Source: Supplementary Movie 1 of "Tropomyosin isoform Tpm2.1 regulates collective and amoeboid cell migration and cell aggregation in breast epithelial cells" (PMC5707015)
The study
The authors use RNAi to lower Tpm2.1, an actin filament binding protein, in non-transformed human MCF10A breast epithelial cells, and test what this does to cell migration, adhesion and aggregation.

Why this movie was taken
It is part of a wound healing test with EGF. MCF10A cells were kept for 24 hours without serum and growth factors, the cell layer was scratched with a plastic tip, and 100 ng/ml EGF was added. Part A is control cells and part B is Tpm2.1-silenced cells; the file carries no label, so which of the two is shown is not certain. The images are DIC (transmitted light), with no fluorescent marker. There is a single panel: the cell sheet is at the top and the wounded area below. The printed clock runs from 0 to about 12 h 54 min. Scale bar 20 µm.

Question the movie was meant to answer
How do the wound edge and the cells along it behave over time after EGF is added?

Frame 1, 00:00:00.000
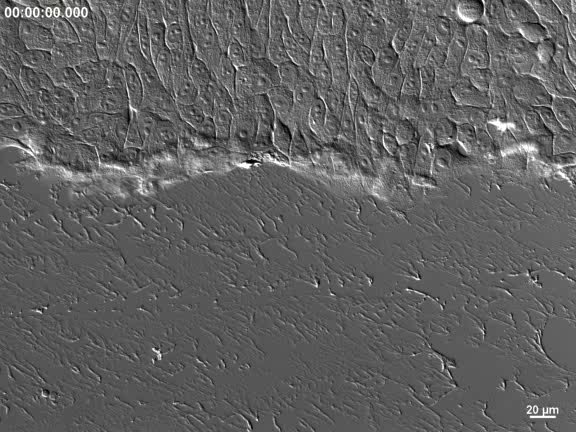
MCF10A cells form an epithelial sheet in which cadherin junctions couple neighbours and integrin adhesions grip the substrate, both tied to actin. A scratch gives the border cells a free edge, and EGF, through its receptor and the ERK and PI3K–Rac pathways, normally drives them to push out Arp2/3-built lamellipodia while myosin contracts the actin behind and cell-cell junctions pull followers along. Tpm2.1 coats and stabilises actin filaments in contractile bundles, so losing it could change traction, adhesion and how well the cells stay together; the movie tests this, though we can't yet say whether these cells are controls or silenced.

At time zero the sheet is still confluent and has not visibly begun to advance. Cells lie tightly packed, with sharp borders and nuclei showing nucleoli, and many are elongated toward the wound. The margin is ragged and thick, probably torn or folded cell material from the scratch, and no broad, thin lamellipodia are clear yet. The bare zone holds no intact spread cells, only short, mostly aligned strands, probably adhesion remnants and matrix left by the removed cells, which could give migrating cells something to grip. One round body within the sheet could be a mitotic or a dying cell; a single frame cannot tell.

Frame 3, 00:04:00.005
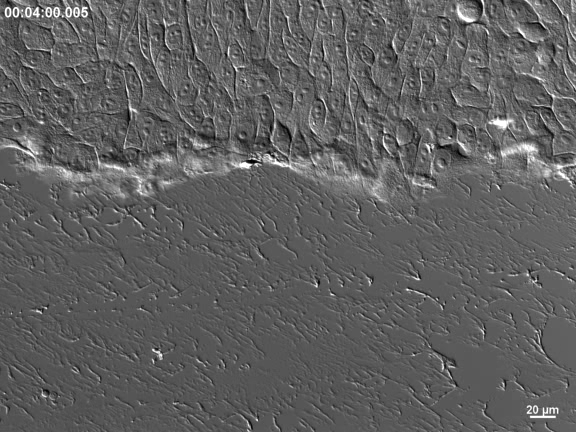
The sheet is still in its starting state: over these four minutes the border cells do not measurably advance, and the cells behind them keep the same neighbours, shapes and borders. The only hint of activity is at the margin, where a tiny ruffle-like tip at the front of one border cell becomes less distinct while faint, low-relief texture persists beside it. This could be local actin turnover, but it is too slight to call a protrusion or a retraction.

In other epithelial cells, EGF activates its receptor and ERK within minutes and can trigger ruffling just as quickly. Moving a sheet takes longer, because new adhesions must form and take load before traction can pull the followers. The stillness therefore does not mean EGF signalling is absent, nor does it tell control from silenced cells. The strands in the bare zone stay fixed, supporting the idea that they are attached residue. The round body neither divides nor breaks up, so its identity remains open.

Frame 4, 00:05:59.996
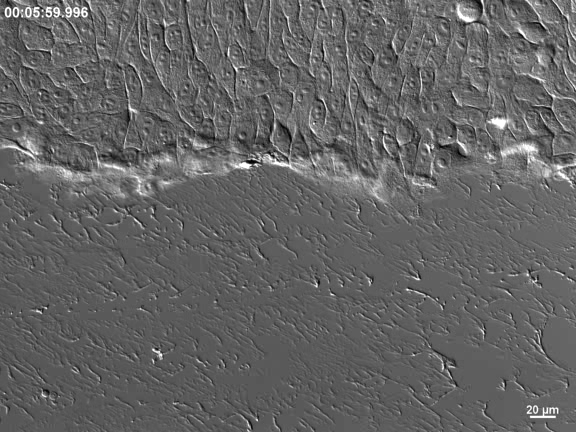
The sheet is still holding its place two minutes on. The border cells have not advanced measurably, and the cells behind them keep their neighbours and junctions, so any EGF response has not yet become collective movement.

The small changes are local. Just ahead of one blunt-ended border cell, faint relief on the substrate looks slightly more distinct. This may be the edge of a very thin lamella, where new actin would push the membrane over the residue, but it is close to the limit of what DIC resolves here. A few cells behind the margin, a strongly refractile patch becomes more compact as its ragged ends shorten. It could be a dorsal ruffle folding back, which EGF provokes in other epithelial cells, or a loose flap of scratched cell settling. The nearby refractile ridge at the margin barely changes, which fits torn or folded material better than an active ruffle.

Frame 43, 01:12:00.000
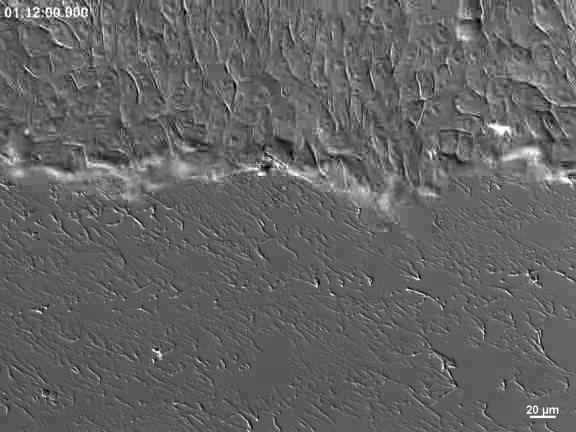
After more than an hour in EGF, the sheet is under way, and one of its cells has divided. The round body deep in the sheet elongates at about 12 min, is pinched at 14 min and forms two bodies by 16 min, lying along the direction of migration; the nearer daughter is still raised at 1 h 12. So it was a mitotic cell, and because it was already round in the first frame, EGF is unlikely to have started that cycle. Close by, two smooth, raised neighbours flatten within about 20 min, probably the daughters of a slightly earlier division.

The edge creeps forward unevenly. At one end, a recess has filled by roughly 15 µm, mostly within the first 40 minutes, leaving the edge there straighter. The blunt group of border cells and the concave stretch each gain roughly 8-10 µm, the blunt group with faint relief ahead that may be a thin lamella, and the refractile knot in the concave stretch rearranges. Probably Rac-driven protrusion gains grip where cells can spread.

Followers slide about 4-9 µm with no gaps opening, though image compression hides fine changes in their junctions. The refractile patch behind the margin has lasted over an hour while shifting shape, so loose cell material now looks likelier than a short-lived dorsal ruffle. Control and silenced remain indistinguishable.

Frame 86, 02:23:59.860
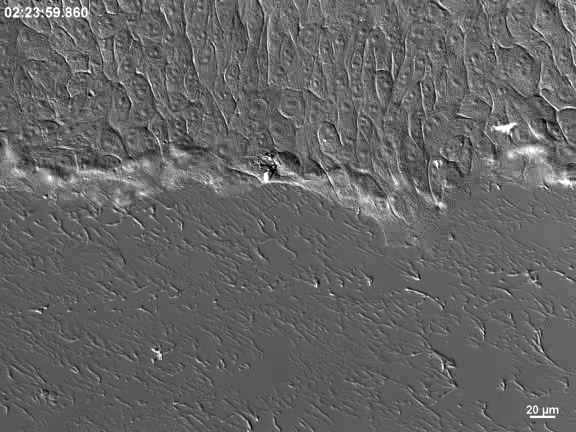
The sheet now advances as a coherent front, still unevenly. The blunt group of border cells leads, carrying its thick front roughly 10 µm forward in small, steady steps. Ahead of it, a thin apron with a discernible rim spreads over the residue, strengthening the earlier lamella reading. Arp2/3-driven protrusion downstream of EGF probably powers this, with new integrin adhesions turning it into traction.

The concave stretch also creeps forward several micrometres, carrying its refractile knot along. Its smooth, arched edge could reflect actomyosin tension pulling along the margin, but DIC cannot show a cable. The far end beyond the leading group barely moves.

Behind the leaders, followers are drawn out toward the wound without gaps, and no cell breaks away, so junctions appear to be transmitting pull. Deeper in the sheet, the nearer daughter of the early division loses its relief between about 1 h 36 and 2 h, flattening back among its neighbours as mitotic tension probably falls and adhesions re-form. Control or silenced remains undecided.

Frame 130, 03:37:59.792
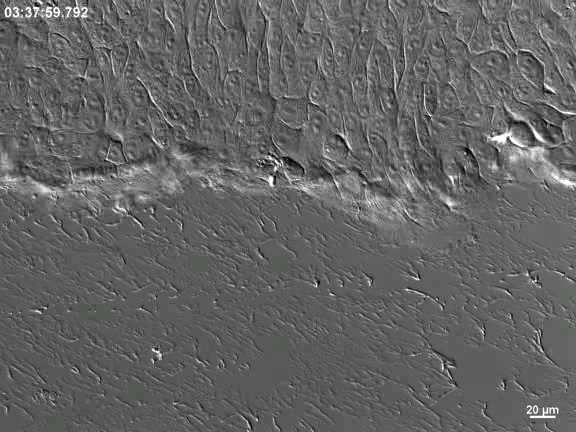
The sheet keeps advancing, but protrusion is now outpacing cell bodies at the leading group. Their thin apron spreads sideways toward the lagging far end, its faint rim ending roughly 20-25 µm farther along, while the thick tips behind it move only a few micrometres. Actin polymerisation probably explores new substrate before adhesions mature enough to haul the bodies forward.

In the concave stretch, nucleated followers slide roughly 5 µm toward the wound, as much as or more than the refractile knot at the edge moves. The arch becomes less distinct, so any tension there is not stopping the flow behind it.

At the far end the margin still stalls. Just behind it, mainly after 3 h 12, one cell rounds up: its outline becomes a sharply bounded, nearly circular body about 20 µm across by 3 h 30, while a neighbour beside it thickens into a tight wedge. Mitotic rounding fits the shape and pace and would squeeze the neighbour; crowding against the stuck edge or weakened adhesion could look similar, and no division is seen yet. The sheet stays continuous, so control and silenced remain indistinguishable.

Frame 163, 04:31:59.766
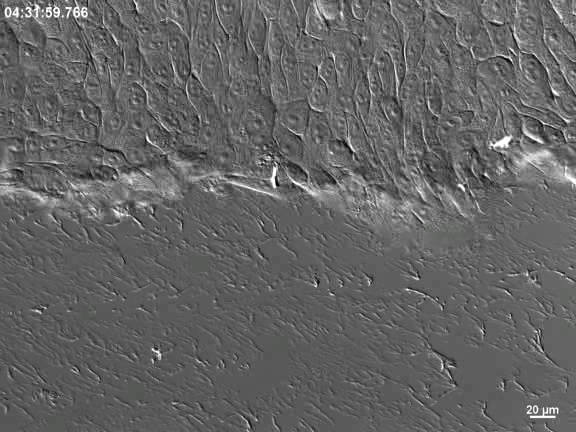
The leading cells are now bringing their bodies up behind the protrusion. Their slender tips push about 10 µm forward and toward the lagging end, while the apron's faint outer rim gains little and blurs. This fits adhesions under the lamella maturing enough for actomyosin to haul the bodies in, though adhesions aren't visible here.

Behind the lagging margin, the rounded cell divides. It elongates at about 3 h 52, is two bodies by 3 h 56, set obliquely to the migration direction, and both lose relief by about 4 h 30 while the neighbouring wedge flattens too. The margin beside them still barely advances.

In the concave stretch, a thick, straight rim roughly 40 µm long sharpens after about 3 h 46. It could be a border cell pulled taut or a folded edge, so my suggestion that the arch was fading no longer holds. Followers still slide several micrometres toward it without gaps, and some beyond it lie stretched parallel to the margin, probably deflected by slow border cells. Deep in the sheet, one newly rounded, refractile cell may be entering mitosis.

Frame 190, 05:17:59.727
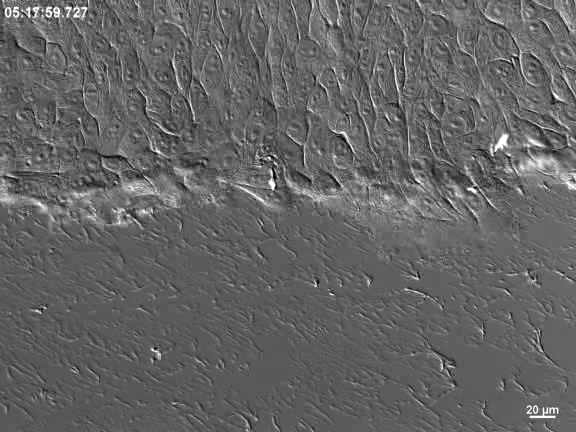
The sheet keeps moving as one coupled layer, and pull from the leading cells is now skewed toward the lagging end. Their slender tips extend about 10 µm, obliquely toward it, and the apron's faint rim spreads along with them, as if Rac-driven protrusion were claiming free substrate sideways as well as ahead. The far margin itself still gains little.

In the concave stretch, nucleated followers slide about 5 µm toward the wound. The thick rim holds until about 5 h 02, then shortens and tilts wound-ward, while the refractile knot moves only about 5 µm. A taut border cell that lost grip at one end would do this; so would an unfolding flap. Beyond it, the long border parallel to the margin breaks up and nucleated cells occupy that zone, so deflection there is probably easing; the thick edge ahead creeps several micrometres.

The rounded cell deep in the sheet divides: it elongates by 4 h 46, is two bodies by 4 h 48 lying along the migration direction, and both daughters are nearly flat by 5 h 18, with neighbours' borders still attached. No gaps or breakaway cells appear, and control versus silenced stays open.

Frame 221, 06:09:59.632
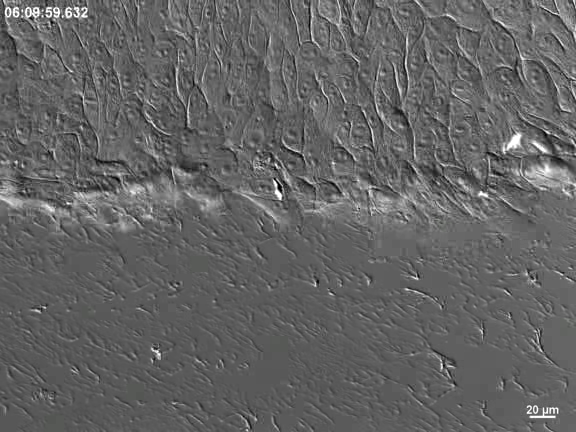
The leading cells are now steering along the wound edge as well as into it. Their outermost tip elongates roughly 15-20 µm toward the lagging end, while neighbouring tips advance little and the refractile material behind them drifts about 10 µm the same way. This fits traction from the sideways protrusion being passed through junctions to followers. The apron also spreads that way, but compression obscures its rim.

The thick border structure at the lagging end shifts only about 5 µm wound-ward and becomes a smooth, sharply outlined bulge, with a taut-looking boundary forming between it and the leaders after about 5 h 40. Crowding against a poorly spread edge, or local contraction, could explain this.

In the concave stretch, the knot and tilted rim now move several micrometres wound-ward, so they are no longer holding fast. From about 5 h 40, thick border material extends beside them, partly filling the recess. Followers keep sliding forward without gaps, so the sheet stays cohesive; control versus silenced remains open.

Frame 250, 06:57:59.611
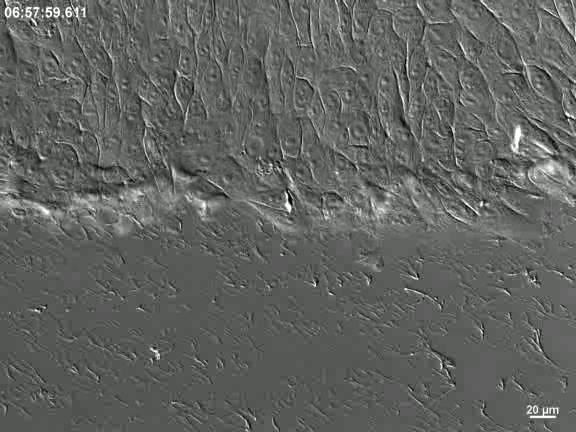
The wound edge is evening out: the stretch that used to lag now advances faster than the leading group. The refractile knot moves steadily about 10 µm, mainly wound-ward, and the tilted rim beside it follows by several micrometres, so whatever held this concave edge has probably given way as border cells gained grip. The margin on its other side creeps forward about 5 µm, leaving the recess shallow.

The leaders are consolidating. Their neighbouring tips gain a few micrometres, but the outermost one makes no lasting advance, so my steering idea needs a caveat: that sideways reach was not sustained. Behind them, a follower with a large, rounded outline becomes distinct after about 6 h 32, while the layer stays continuous.

At the lagging end, the bulge rounds up and its boundary draws away from the leaders by about 5 µm. Contraction or weak substrate adhesion could do this; division is not evident. Residue ahead seems sparser after 6 h 40, but this sudden, field-wide change fits compression rather than matrix degradation. Control versus silenced remains open.

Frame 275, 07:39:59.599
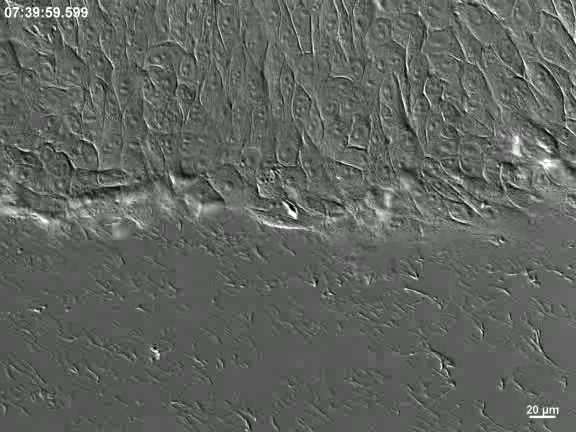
The concave edge is now reorganising into a convex front. The refractile knot turns and moves about 5 µm wound-ward, and just ahead of it a broad, curved rim roughly 40 µm long gains definition from about 7 h 20, standing out by 7 h 40. This is probably a border cell thickening behind its protrusion as actin polymerisation meets tension, though an unfolding flap could look similar. The leading tips make no clear further gain.

At the end where a recess filled early, followers slide toward a slow, thick border. One there becomes a box-like cell about 40 µm long, stretched parallel to the margin, and its rounded neighbour shifts about 10 µm along the edge. Blocked flow probably redirects cells sideways here.

At the lagging end, the bulge loses its rounded outline between about 7 h 10 and 7 h 20, leaving a smaller, irregular refractile body. Flattening, detachment or focus drift could explain this; no daughters are resolved. The sheet stays continuous, so control versus silenced remains open.

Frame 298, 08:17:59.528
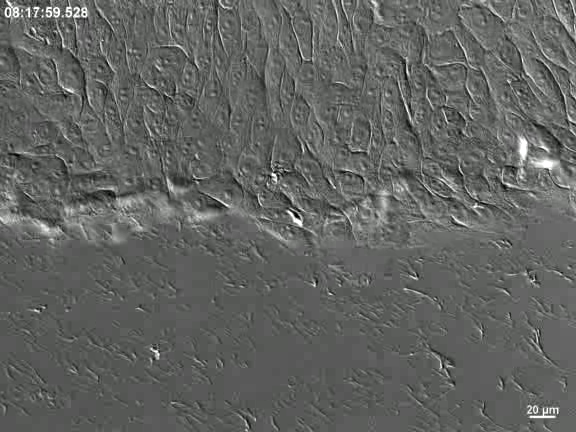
The sheet's once-concave stretch is now spreading rather than building a thick edge. The broad rim fades from about 7 h 46, then shortens and tilts wound-ward, while the margin beside it gains roughly 10 µm and a new cell border becomes distinct behind it. A border cell flattening as fresh adhesions take hold would explain this; so would the unfolding flap. The convex rim was therefore transient, not a stable new front. The knot rides forward about 7 µm, and the leading tips gain little.

At the early-filled end, followers still push toward the slow edge, which creeps only a few micrometres. The box-like cell loses its sharp outline from about 8 h, while a smooth boundary roughly 40 µm long forms around its neighbours. Crowded cells probably rearrange and flatten there, although compression blurs their junctions. Deeper, several borders sharpen after 8 h 10, perhaps from local contraction.

At the lagging end, refractile bodies merge and separate again, so loose or dying cells look likelier than living border cells. The sheet remains continuous; control versus silenced is still open.

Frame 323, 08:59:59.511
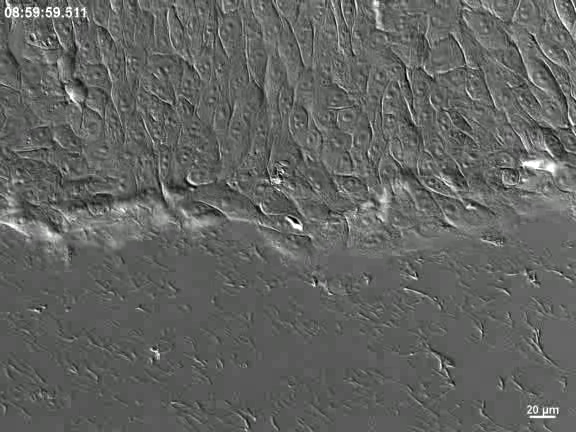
A follower cell deep in the sheet divides while the layer around it keeps moving, the fourth division here that I can follow to two daughters. It balls up by 8 h 24, stays spherical for about 20 minutes, elongates by about 8 h 48 and is two bodies by 8 h 52. By 9 h the daughters are flattening, the one farther from the wound first. Cortical actomyosin and osmotic pressure normally drive such rounding, and a contractile ring the pinching. Neighbours' borders stay drawn to it without a gap, so junctions probably hold. The daughters separate roughly along the direction of migration, as the stretch of the sheet would favour. The border sharpening I put down to local contraction may, for this cell, have been early rounding.

Division this soon after starvation suggests a cell already past its growth-factor checkpoint, not one EGF newly sent into S phase.

The front gains only a few micrometres; the knot creeps wound-ward, and a narrow follower beside it stretches its tapered end into the margin. Refractile bodies at the lagging end merge. Control versus silenced stays open.

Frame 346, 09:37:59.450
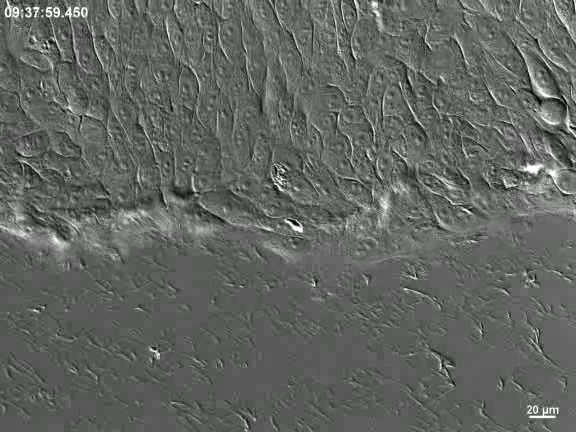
Both daughters of the deep division flatten back into the sheet, losing most of their relief by 9 h 38 while neighbouring borders stay attached. They are probably rebuilding substrate adhesions as mitotic cortical tension falls, so division costs the layer little continuity.

Another follower, behind the lagging end, starts rounding by about 9 h 24 and is a smooth sphere roughly 20 µm across by 9 h 38. An elongated, sharply outlined cell tapers down to it, perhaps a neighbour pulled taut. Mitotic entry fits best, but division is not yet seen. A second round body appears beside the shrinking refractile material; there, detachment or death is just as plausible.

At the front, a nucleus becomes visible within the leaders' thin zone while the outer rim gains little, so cell bodies are still catching up with protrusion. Beside the knot, which barely moves, a border cell becomes smoothly outlined and stretched along the margin, suggesting tension or spreading parallel to the edge. No gaps open; control versus silenced remains undecided.

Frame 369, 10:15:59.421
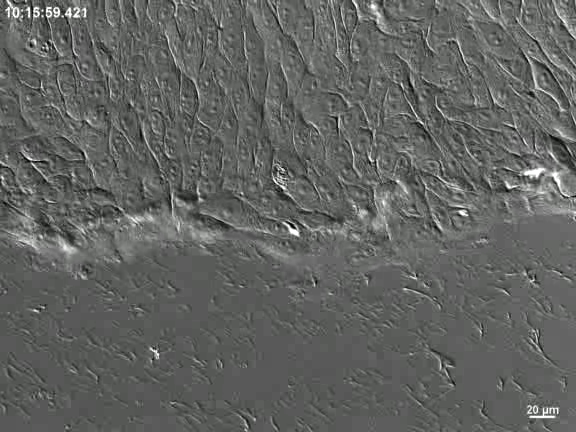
The sheet's pull has shifted to the early-filled end, where followers are now breaking through the slow border instead of piling up behind it. They slide about 4 µm wound-ward and, reversing their earlier sideways drift, about 5 µm along the margin toward the concave stretch. The long boundary parallel to the margin breaks into oblique borders from about 9 h 50, and a narrow follower's tip reaches roughly 10-15 µm into the thick edge, most clearly after 10 h. Ahead, diffuse, low-relief texture extends perhaps 10 µm farther over the residue, probably a thin lamella whose new adhesions give the bodies traction. A Y-shaped cell contact behind fades, consistent with junction remodelling or flattening.

The rounded follower behind the lagging end divides: it elongates by 9 h 44, is pinched at 9 h 46 and is two bodies by 9 h 48, set obliquely to the migration direction. Both are flattening by about 10 h, leaving tapered borders and no gap. The round body at the refractile material persists past 9 h 56, then becomes an open, irregular outline; spreading, collapse or detachment could explain it.

The leaders' rim and the knot move only slightly, and the lagging margin gains little. Control versus silenced stays undecided.

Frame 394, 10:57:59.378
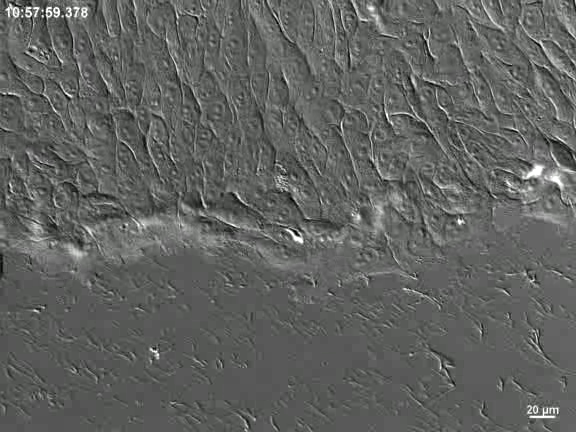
The leading cells are now moving their bodies into ground their lamella had already claimed. Nuclei with clear nucleoli sit inside the once-thin apron, a tapered border lengthens obliquely toward the wound, most clearly by 10 h 58, and the faint outer rim gains about 5-10 µm. Adhesions under the apron have probably matured enough for actomyosin to haul the bodies in. The knot, almost stationary before, moves about 5 µm wound-ward.

At the early-filled end, the breakthrough is only partial: the narrow follower's tip makes no lasting gain and loses definition, although another border reaches into the thick edge by 10 h 58. Behind it, a cell takes on a round outline roughly 20 µm across from about 10 h 44. Early mitotic rounding or crowding would fit; it lacks the refractile sphere seen in the confirmed divisions.

The lagging end begins to spread too: a smooth, bright rim about 25-30 µm long stands out by 10 h 58, with a nucleus in the flat zone behind it, probably a lamella. A rounded outline also forms beside the refractile bodies there, perhaps a detaching cell.

Followers behind the early-filled end and the concave stretch keep sliding 4-5 µm, but those deep behind the leaders barely move, so the layer is probably being stretched there. No gaps open; control versus silenced stays open.

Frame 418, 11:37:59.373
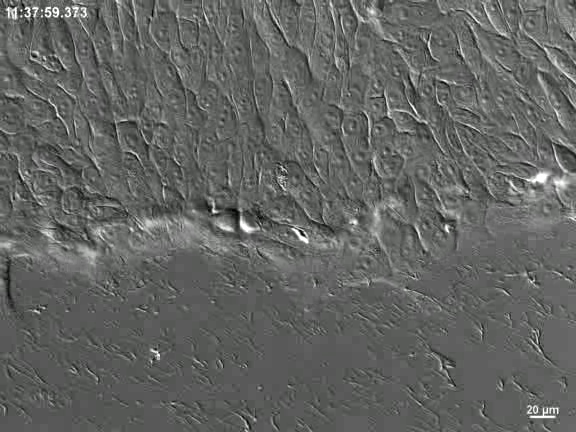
A border cell beside the knot divides right at the wound edge while still held in the margin. It thickens from a flattened spindle into a lens by 11 h 10, becomes a refractile sphere roughly 25 µm across by 11 h 18, and is two bodies by 11 h 30. The daughters lie side by side along the margin and are still raised at 11 h 38, so they probably have yet to respread. This axis differs from the divisions deeper in the sheet, which ran along or oblique to migration; tension along the edge may have oriented the spindle. Mitosis temporarily costs this cell its spread protrusion, so this stretch of front gains little, while the knot shifts about 5 µm along the edge.

The leaders' apron rim gains roughly 10 µm, and at their flank nucleated cells and fresh oblique borders extend several micrometres into it, consistent with bodies still catching up. Followers deep behind them stay almost in place, so the pull is not moving cells that far back. At the early-filled end, the round-outlined cell never becomes a sphere, favouring crowding over mitosis. A thin, dark edge enters the bare zone beyond it, perhaps a protrusion or loose flap. Control versus silenced stays open.

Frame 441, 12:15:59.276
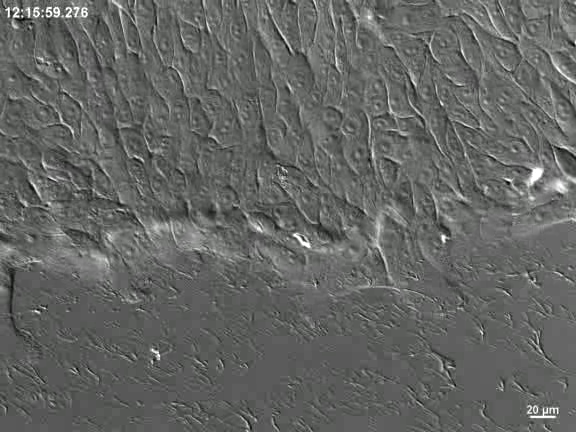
The dividing border cell's daughters settle back into the margin, restoring a spread front. One loses most of its relief by about 11 h 50 and the other by 12 h 10, with only a small refractile remnant left, and the edge doesn't split between them. Rebuilt adhesions and falling cortical tension probably let them flatten.

The leaders tighten as they advance. From about 12 h 02 a contact between two of them sharpens into a thick, forked border reaching roughly 10 µm farther wound-ward, and the apron's rim becomes a clear arc, gaining perhaps 5 µm. Actomyosin pulling on that junction could explain the thickening, as could overlapping cell edges.

At the early-filled end, a follower's border crosses the thick edge from about 11 h 56 and persists, so the breakthrough now looks more sustained. Beyond it the dark edge lengthens by about 20 µm, favouring a protrusion over a loose flap. The lagging margin's smooth rim, blurred for the past hour, becomes a sharp curve again after 11 h 56, strengthening the lamella reading. Followers remain gap-free; control versus silenced stays open.

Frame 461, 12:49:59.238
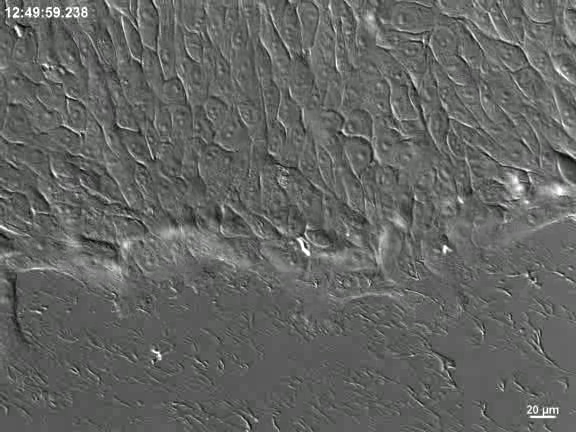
The sheet is still advancing as a cohesive layer as the recording nears its end, and even the lagging end joins in. Its curved rim extends about 10-20 µm along the margin toward the leaders, with nuclei visible in the flat zone behind. This strengthens the lamella reading and suggests border cells are gaining adhesion there. The refractile body beside them, carried roughly 40 µm wound-ward since the start, stretches into a narrow strip that dims by 12 h 50, fitting loose or dying material riding on the sheet.

The leaders' apron gains roughly 5 µm, and nucleated bodies move up close behind its rim. Their sharp forked border opens into a smooth, lens-shaped outline from about 12 h 28, so a taut junction now looks less likely than overlapping or folding cell edges.

At the early-filled end, a smooth arc lengthens and sharpens ahead of the thick edge after 12 h 30, probably another lamella, while the dark edge beyond barely lengthens. Deeper followers' borders curve and sharpen without gaps, consistent with junction remodelling. The wound remains open, and control versus silenced cannot be settled from these unlabelled cells.

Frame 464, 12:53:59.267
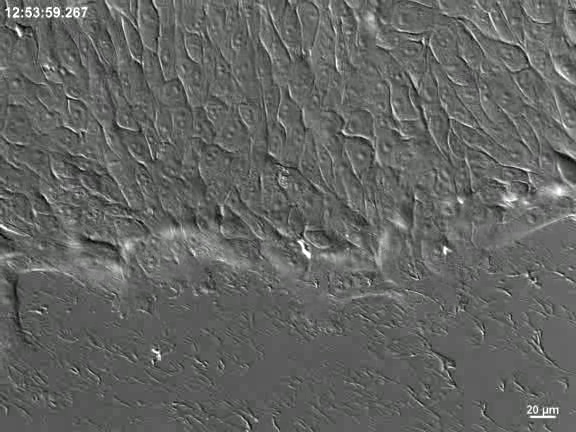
The sheet ends the recording still coupled and with the wound open. Four minutes is too short for measurable advance here: the lamella rims of the leaders and the lagging end hold position, and followers keep their neighbours without gaps.

The clear change is beside the lagging margin. The main refractile body there, tall and narrow at 12 h 52, collapses into a smaller, lower patch by 12 h 54, with curved borders standing out where it had been. A blebbing or dying cell, or a loose flap folding down, would change this fast; no division is seen. The leaders' lens-shaped outline loses its wound-side wall, perhaps as overlapping edges flatten, but compression also shifts texture here.

Overall, these cells migrated cohesively but unevenly, with protrusion usually preceding cell bodies. That alone can't identify control or Tpm2.1-silenced cells.

